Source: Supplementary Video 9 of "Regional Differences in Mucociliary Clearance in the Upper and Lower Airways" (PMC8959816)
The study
The authors compare how mucus and particles are cleared by cilia in the nasal cavity (posterior nasopharynx, the region dorsal to the soft palate) and the trachea of mice, filming fluorescent beads in freshly euthanized animals under a dissecting scope.

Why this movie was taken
A small breach was dissected in the ventral wall of the posterior nasopharynx, leaving an area without epithelial cells where the mucus could be examined. Fluorescent 3 µm beads were aerosolized directly onto this area from the outside, with the lower jaw removed. Bright spots in the grayscale image include beads; other bright patches are not labelled. Single panel, scale bar 500 µm. Preparations were usually kept at 37 °C. Genotype is not stated for this movie (the study's standard mice are C57BL/6N). No clock is printed and the frame interval is not stated; orientation is not labelled.

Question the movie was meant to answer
What do beads landing on the area without epithelium do over time, and how do they compare with beads elsewhere in the field?

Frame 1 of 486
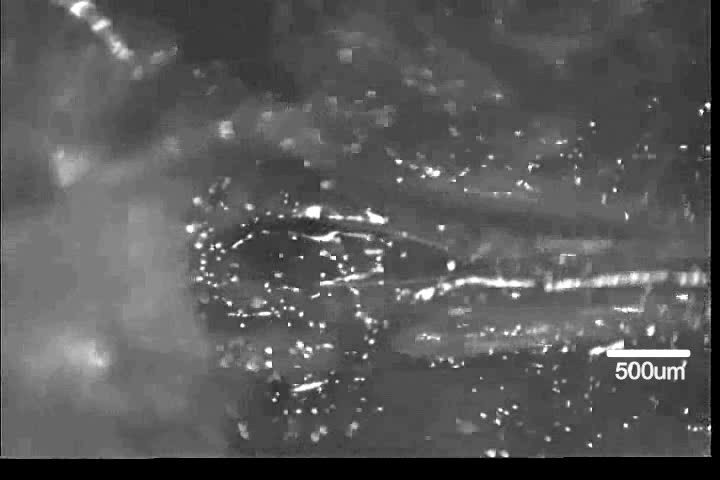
The posterior nasopharynx clears itself through a partnership between ciliated cells, whose beating tips push on the overlying mucus, and secretory cells and glands that supply that mucus, which traps inhaled particles. In life the load is carried toward the pharynx and swallowed. In this freshly killed mouse, breathing, blood flow and swallowing have stopped, but cilia are known to keep beating for some time after death, so transport can still be followed.

The breach in the ventral wall removes the ciliated cells from one patch and separates two possibilities. If mucus is a cohesive sheet or set of strands, cilia on the intact edges could tow beads across the gap; if it is loose fluid or separate pieces, beads there should stall or drift.

At the start, the probable breach is the dark, elongated area roughly 1.5 mm long, edged by bright tissue or fluid margins. Beads already dot its interior and rim and the tissue around it, so something is holding them within the opening: probably a mucus film spanning it, though some may lie deeper on the dorsal wall. Several bright lines could be mucus strands, bead clumps or wet edges. A single frame cannot show whether anything is moving.

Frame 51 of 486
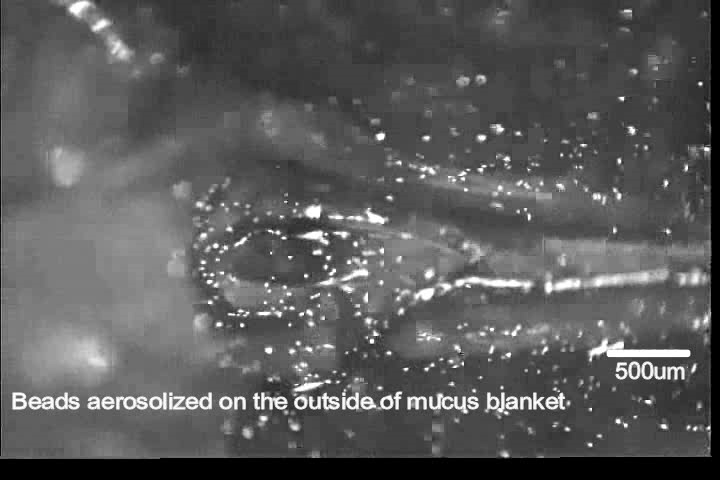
The mucus over the opening is being pulled as a connected material, even though no ciliated cells lie beneath it. A bright bead or bead clump near the narrow end of the breach creeps about 140 µm toward the rounded end, in small, even steps. Every bead that can be followed in the dark interior creeps the same way, typically by about 75 µm, and the slanting strand's outer tip recedes with them. The bright ridge beyond the narrow end, the large clump on the rim and the beads along the margins stay put, so the specimen itself is not drifting. Beads close to the rounded end barely advance.

The likeliest motor is ciliated epithelium still beating on the far, dorsal side or at the edges, dragging the mucus and carrying beads on its outer face. In another breached preparation from this study, cilia were seen beating on the dorsal wall once the mucus ruptured. Fluid flow, elastic recoil or push from the spray remain possible here. The caption supports the film interpretation by placing the beads on the outside of a mucus blanket. More beads are visible on the surrounding tissue, probably because aerosol is still landing.

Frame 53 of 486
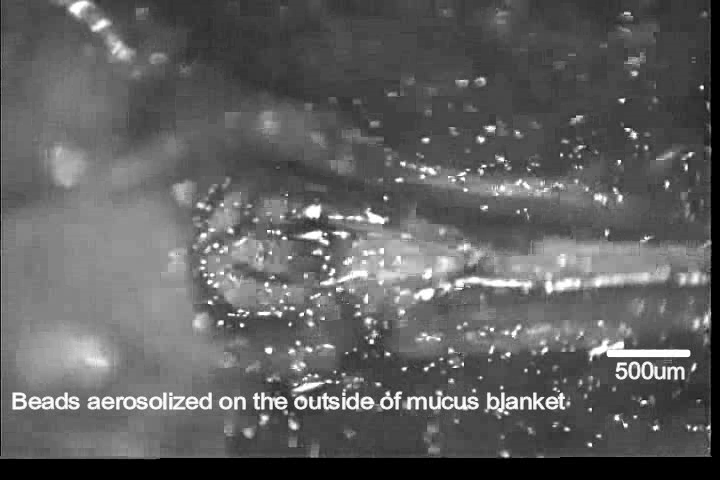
The mucus-covered opening is probably receiving a fresh puff of aerosol. Within two frames a pale, cloudy veil builds over the dark interior and over the tissue beside its narrow end, raising the brightness of the interior by more than half and partly hiding the thin strand along the inner edge. The large bead clumps on the rim, the strand at the narrow end and the beads along the rounded end keep their positions.

That is too sudden and widespread for ciliary transport, which should displace beads gradually along a path. A drifting mist of droplets lit by the lamp fits best, although a wet film changing its reflection is possible, and compression makes the veil's edges unreliable. At the pace of the earlier creep the film would advance only about 3 µm here, too little to see, so the interval neither shows nor denies transport. The film makes no jump as the puff arrives, which weakens the idea that the spray's air jet was what moved it earlier.

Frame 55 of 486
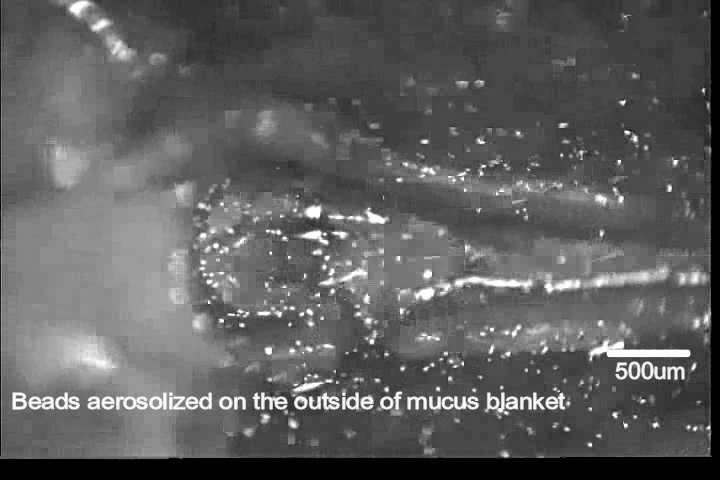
The aerosol cloud is moving on from the opening while the mucus beneath keeps its beads. The pale veil over the narrow end of the breach and the dark interior dims by about a quarter within two frames, but it brightens over the tissue outside the rounded end and on the flank, and the gap stays well hazier than before the puff. The mist is therefore spreading across the specimen rather than clearing. Such fast brightening and fading, passing from one place to the next, favours a droplet cloud over material moved by cilia or a changing reflection from the film.

The rim clumps, the bright strand leading away from the narrow end and the beads along the rounded end hold their positions, and no air jet visibly shoves the film. Two frames are too few to reveal its slow creep, so the lack of visible movement says nothing about whether the mucus is being towed. Some beads on the surrounding tissue fade or disappear, but compression smears fine detail here, so I would not read that as clearance.

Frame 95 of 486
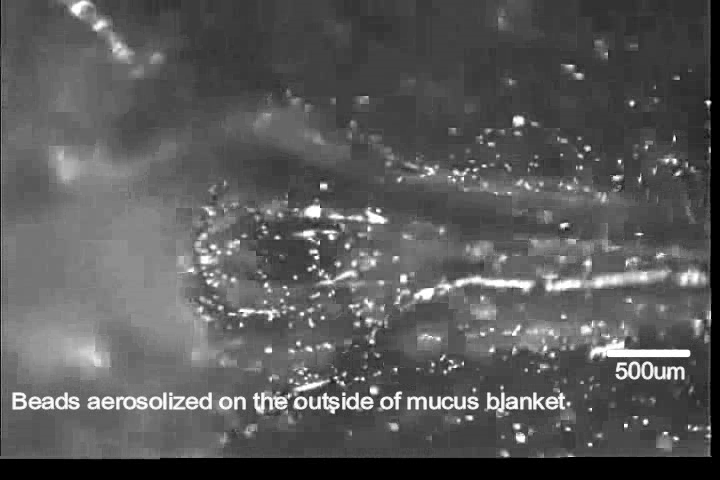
The mucus over the opening keeps creeping toward the rounded end while fresh beads probably land on it. Nearly all the beads that can be followed in the dark interior advance, typically by about 60 µm, and the bright bead near the narrow end covers about 150 µm. The beads keep roughly the same order and shift together, as they would if embedded in one connected film. Those nearest the rounded end move least. The bead row along one long side and the rim clumps stay fixed, so they probably sit on the margin rather than on the moving mucus.

The pace is close to that before the puff, although haze still hangs over the field for most of the interval. A film pushed by spray should have surged with the puff, so a steady pull fits better, probably from cilia beyond the gap; beating itself cannot be seen.

On the surrounding tissue the bead pattern changes far more between frames, and brief streaks appear near the bright ridge. Those fit droplets or beads in flight, so spraying has probably continued. New spots appear in the interior, but bead numbers remain approximate because of compression.

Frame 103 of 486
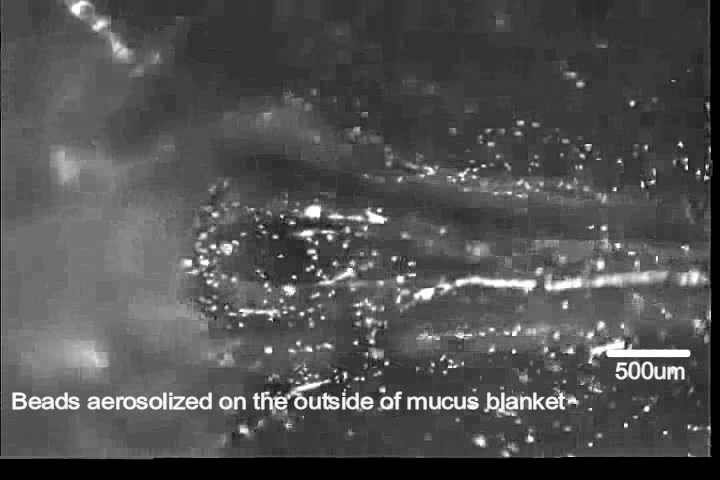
The mucus over the opening continues its slow creep, and interior beads advance by only about 10 µm in this short interval, close to the limit of what can be followed. The rim clumps and the bead row along one long side stay in place. A few beads appear, such as one outside the rounded end, or fade. The bright strand beyond the narrow end is also still.

Much faster movement is visible outside the opening. On the pale tissue flanking that strand, a diffuse bright patch slides away from the breach for a few frames, then breaks up, while a smaller spot on the other side of the strand shifts the same way. Neighbouring beads do not travel with them. These are more probably droplets crossing the field or spreading into the wet surface than cilia-driven mucus, which should carry adjacent beads together, although a loose mucus fragment remains possible.

As haze over this tissue fades, its bead row becomes clearer, so that change is visibility rather than new accumulation.

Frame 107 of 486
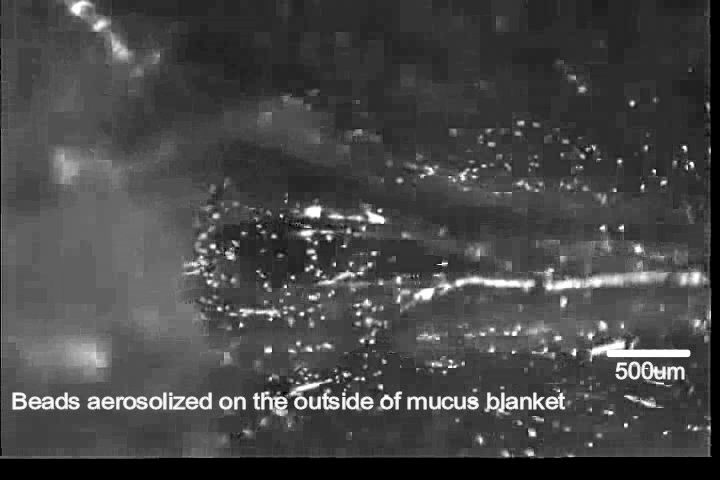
The aerosol is probably dying away: haze over the opening and the midline tissue drops sharply, and the last droplets drift across the field. On the side of the bright strand where a spot shifted earlier, a pair of spots and a third near them move away from the breach by roughly 50 to 100 µm in only three or four frames. They travel about ten to twenty times faster than the film over the gap, in the opposite direction, and at unequal speeds, while a blurred spot on the tissue beside them and the strand stay put. Mucus moved by cilia should carry neighbouring beads together, so airborne or freshly landed droplets in a slackening air current fit better. A thin surface-fluid current is not excluded.

Within the opening, the film should advance only about 5 µm over so few frames, and the beads show nothing faster; the small shifts that can be measured still point toward the rounded end. The rim clumps remain in place. Because the haze is thinning, fading beads are not evidence of clearance.

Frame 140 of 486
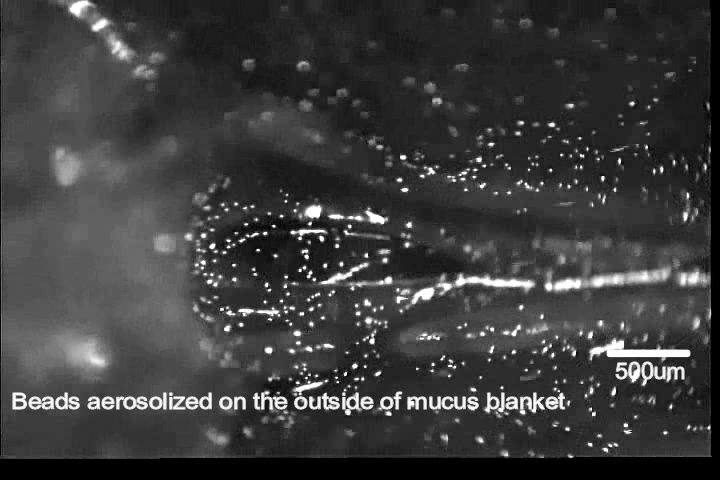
The mucus over the opening is acting as a moving trap: its visible bead load grows while the whole film creeps toward the rounded end. As the haze clears, the interior resolves into many separate beads, including an arc just inside one long side. All the beads that can be followed across the dark area advance together, typically by about 45 µm, while the rim clumps and the bead row on the opposite side stay put. The pace has not dropped as the haze clears, so the spray's air current is unlikely to be what moves the film. A continuing pull, probably from cilia beyond the gap, fits better. Clearer viewing explains part of the rise in bead number, but fresh spots, including blurred discs beyond the rounded end and on tissue outside the focal plane, suggest aerosol is still settling.

The midline tissue beside the bright strand retains few sharp beads. Spots appear there and are soon gone, and one seems to step toward the breach by roughly 200 µm, if it is the same bead throughout. Such quick, scattered movements in differing directions fit late droplets better than ciliary clearance. Beads on the flanking pale tissue mostly stay.

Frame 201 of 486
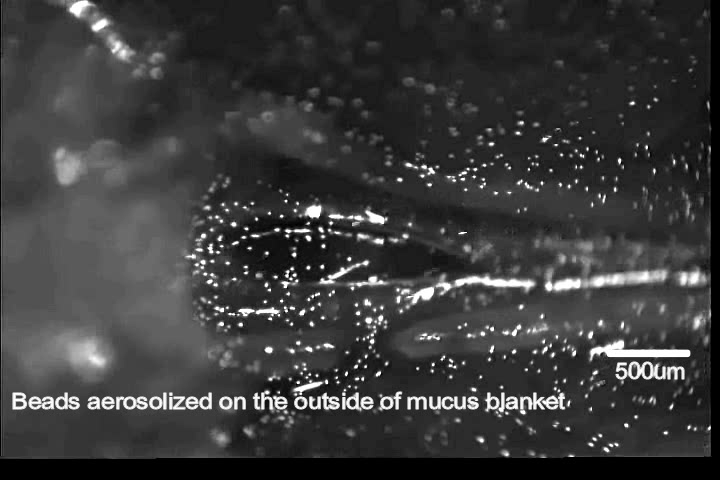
The mucus over the opening is still being pulled slowly as a connected material. The short bright bar, the bead column beneath it and the outer bead of the slanting strand creep together toward the rounded end by roughly 70 to 120 µm, keeping their arrangement approximately. The rim clumps and the bead row along the opposite side stay fixed, so they probably lie on the margin. The film moves fastest toward the narrow end, about 2 µm per frame, and at less than half that in the part nearest the rounded end, so it is shortening ahead as it travels. The film may be compacting there, or sloping away from the viewer beneath the rim.

Shared steady motion where no epithelium lies directly beneath fits a cohesive film dragged by cilia elsewhere, probably on the dorsal wall or intact edges. Fluid flow remains possible.

Outside the rounded end, a blurred disc approaches the rim by about 200 µm, shrinking to a sharp spot on the way. It is probably a late droplet or bead settling through the focal plane, although a bead sliding down a wet slope could look similar. It moves against the film, so it does not report the film's transport.

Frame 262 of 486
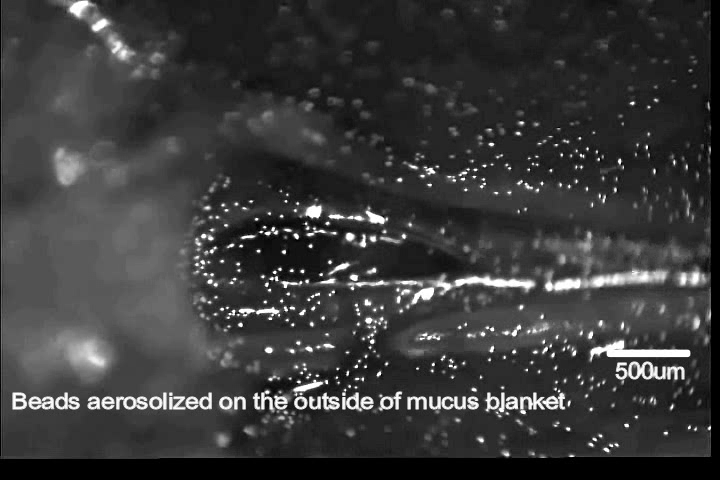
The mucus spanning the opening is still being drawn toward the rounded end, at roughly the pace of the last interval. The outer tip of the slanting strand and the bead beside it near the opening's edge move together by about 110 µm, in near-even steps. The rim clumps, the bead row on the opposite side and the bright ridge stay fixed. Elastic recoil should slow as tension is released, so this persistence favours a continuing motor, most likely cilia on the dorsal wall or intact edges; slow fluid flow is not excluded.

The mucus is deforming rather than sliding as a rigid sheet. The bead column further in advances only about 60 µm, the strand shortens because its inner end lags, and beads at the rounded end barely shift. Material is therefore bunching up or slackening ahead, perhaps where the film is anchored. Behind it, the dark area near the narrow end holds few beads, so little new aerosol seems to be replacing those carried away.

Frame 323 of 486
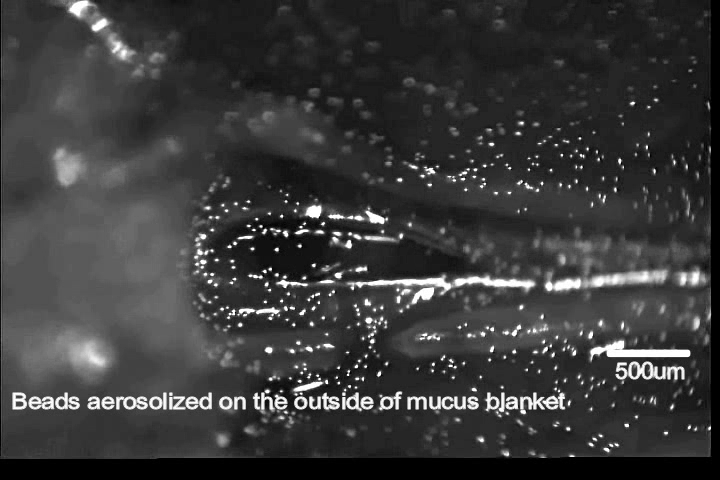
The mucus over the opening keeps creeping toward the rounded end. The bead column beneath the rim clumps and the slanting strand with its neighbouring beads, on opposite sides of the gap, advance together by roughly 70 to 110 µm in fairly even steps. A bead deeper in the dark area moves only about 40 to 50 µm, and beads at the rounded end barely move, so material still seems to bunch up or slacken ahead.

Behind the bead column, the short bright bar lengthens by about half, from roughly 150 to 230 µm, because its outer end stays nearly fixed at the margin while its inner end follows the column. A thread stretched between a moving region and an attachment would do this, but stretching alone should thin and dim it, and the bar grows brighter. More of a bead-laden thread is therefore probably being drawn out from under the margin, or beads are gathering along it. Either way, mucus at the margin is joined to the moving film.

A bright line also strengthens along the opposite long side of the gap, continuing the strand beyond the narrow end, without moving. It is probably a wet edge reflecting more light as the mucus surface changes shape, though mucus building up there is possible.

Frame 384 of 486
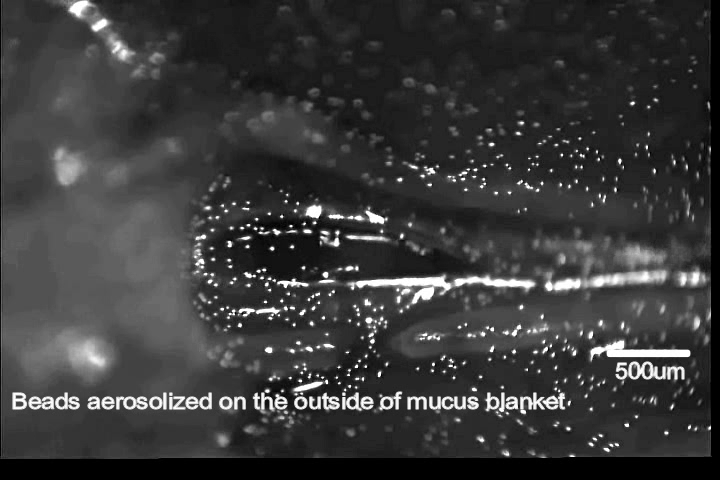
The mucus over the opening keeps creeping toward the rounded end, a little more slowly, and new bead-laden mucus is being drawn into the gap behind it. The bead column beneath the rim clumps advances about 75 µm. The bar behind it lengthens slightly more until about frame 345; then its outer end leaves the margin and follows by roughly 50 µm. An attachment may have slipped, or the tail of the thread has come out from under the wall. From about frame 350, blurred spots emerge along the margin near the narrow end and creep into the dark gap. They probably lie on mucus coming out of the intact airway, which would make the exposed film part of one continuous blanket. The outer beads of the slanting strand move about 60 µm, while rim clumps and flanking beads stay fixed, still fitting a pull from cilia beyond the gap.

Beyond the narrow end, a diffuse bright mass appears late beside the bright strand and slides toward the breach by about 350 µm, at roughly ten times the film's pace. It passes blurred spots that stay still, so it probably occupies another layer. It could be bead-laden mucus carried by cilia inside the intact nasopharynx, seen through the wall, but drifting mist or a shifting surface reflection cannot be excluded.

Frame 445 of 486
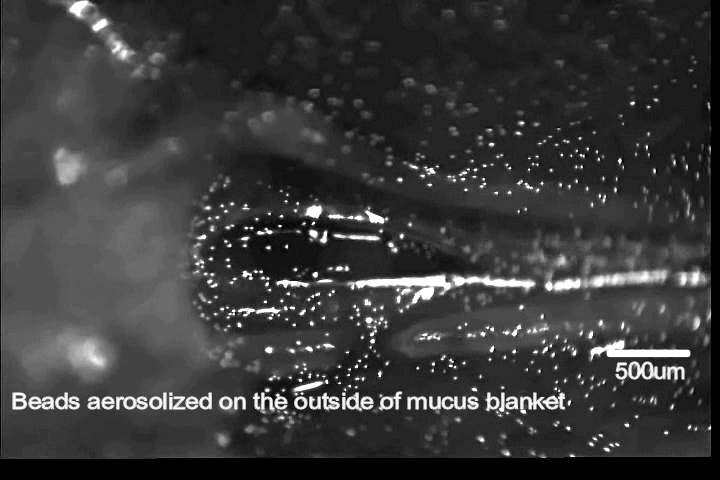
The mucus over the opening continues toward the rounded end, and the thread freed from its margin is now carried along almost without lengthening. The bead column and the bar behind it advance by roughly 50 to 75 µm. Beads at the rounded end still barely shift, while some beads along one long side keep sliding past them toward the rim, so the film slows more in the middle than along that edge. It probably remains held or bunched there, or passes out of view beneath the rim.

The spots that came out beside the narrow end move well into the gap, by roughly 120 to 150 µm, and two of them sharpen as they clear the margin. Mucus is therefore still being supplied from the intact side.

The diffuse mass beyond the narrow end slides about 600 µm toward the breach, close to ten times the film's pace, changing shape and dimming before it reaches the opening. Blurred spots around it stay still. Its long, consistent path makes drifting mist less likely, and favours bead-laden mucus moved by cilia inside the intact airway and seen through the wall. Film on the open side, far from cilia and partly held, would then lag.

Flanking beads stay fixed. Since aerosol came from outside, they probably sit on the wall's unciliated outer surface.

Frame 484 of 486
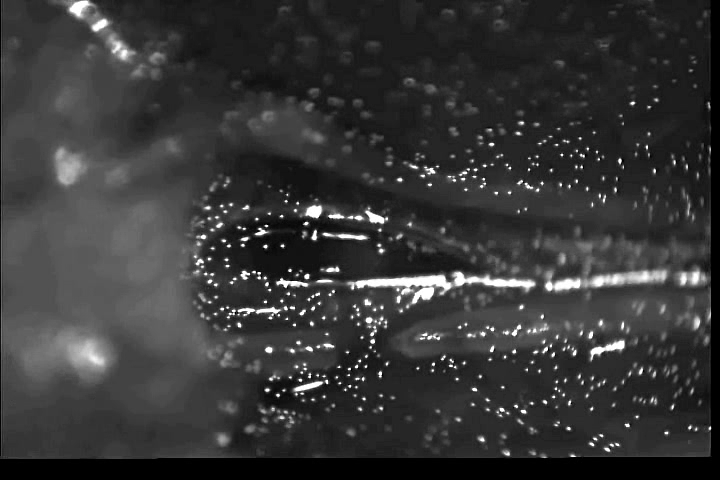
The mucus over the opening is still being transported as one connected material, with no sign of the pull running down by the end of the movie. The thread freed from the margin advances about 70 µm toward the rounded end with little change in length. Beads across the gap, near the slanting strand, move about 60 µm the same way, and the beads drawn in from the narrow end follow. The pace is slightly above that of the last two intervals, which fits a continuing motor, probably cilia beating beyond the breach, better than spent recoil, although slow fluid flow remains possible.

Beads at the rounded end and the rim clumps hardly move, so the film is probably still bunched or held there, and flanking beads on the unciliated outside stay put. Beside the bright strand, the diffuse mass has faded and spread into a thin band, but its leading part still advances by roughly 250 µm, almost to the narrow end. That continued approach toward the gap supports fast transport in a layer inside the airway, though its depth is still not shown. Beads newly visible lower on the flanking tissue were uncovered when the caption ended, not freshly deposited.

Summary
The airway clears particles when beating cilia push overlying mucus that has trapped them. Here a breach removes the ventral epithelium, but mucus spans the gap and holds beads landing on its outer face. No clock is given, so times are frame numbers. From the first frames to the last, nearly all traceable beads in the gap creep together toward the rounded end, until those that come near it all but stop. One bead is carried almost 900 µm in all; those deeper in the gap cover about 350 to 500 µm. An aerosol puff (frames 49 to about 107) hides the film but does not alter its pace, about 1.1 to 1.5 µm per frame until 323, near 1 afterwards, without stopping. The rim clumps and flanking beads stay fixed, so the specimen is not drifting. The film also deforms: it slows and its beads crowd toward the rounded end, a thread lengthens until about 345 and then leaves the margin, and new mucus enters near the narrow end from about 350. Cohesive mucus pulled by cilia beyond the breach fits best, but beating itself is never visible here.

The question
Largely answered. Beads on the area without epithelium are trapped and carried together toward the rounded end throughout the movie. Local cilia are therefore not needed, and connected mucus can transmit movement from elsewhere. Beads at the rounded end and margins move little or not at all. Beads on flanking tissue stay fixed, probably because they sit on the unciliated outer surface. Quick, scattered movements outside the gap during spraying are most likely droplets. A diffuse mass beyond the narrow end moves about ten times faster than the film (356 to 476), but its depth and identity are uncertain. In the study's other movies, cilia are seen on the dorsal wall once such a blanket ruptures, and beads sprayed on a breached trachea's blanket are not carried along it, so spraying alone need not move a film. Without a frame interval, orientation labels or a cilia-stopped control, this movie gives neither absolute speed, anatomical direction nor proof of the motor.

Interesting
A mucus thread grows from about 150 to 280 µm between 262 and 345, then travels at nearly constant length. It brightens as it lengthens, so it is more probably drawn out from under the margin, or gathering beads, than simply stretched. I am moderately sure. In pig airways, cilia pull strands from gland ducts until they break free (PMC9060506). Labelling mucins, or cutting the thread to measure recoil, would test it.

Two beads in mid-gap start about 270 µm apart and end about 140 µm apart, and beads at the rounded end hardly shift. The film may be compacting against a hold, or sloping beneath the rim. The crowding is fairly secure, its cause is not. Depth-resolved imaging of embedded beads would separate these; humidity control would exclude drying.

The fast diffuse mass may be mucus inside the intact airway, with the exposed film lagging because it is far from cilia. I have low to moderate confidence; moving mist or reflections could look similar. Two speeds in one airway have precedent: in piglet trachea, mucus bundles move at about 0.3 mm/min and small beads at about 1 mm/min (PMC5596833). Differently labelled beads inside and outside, with cilia slowed by cooling, would test it.

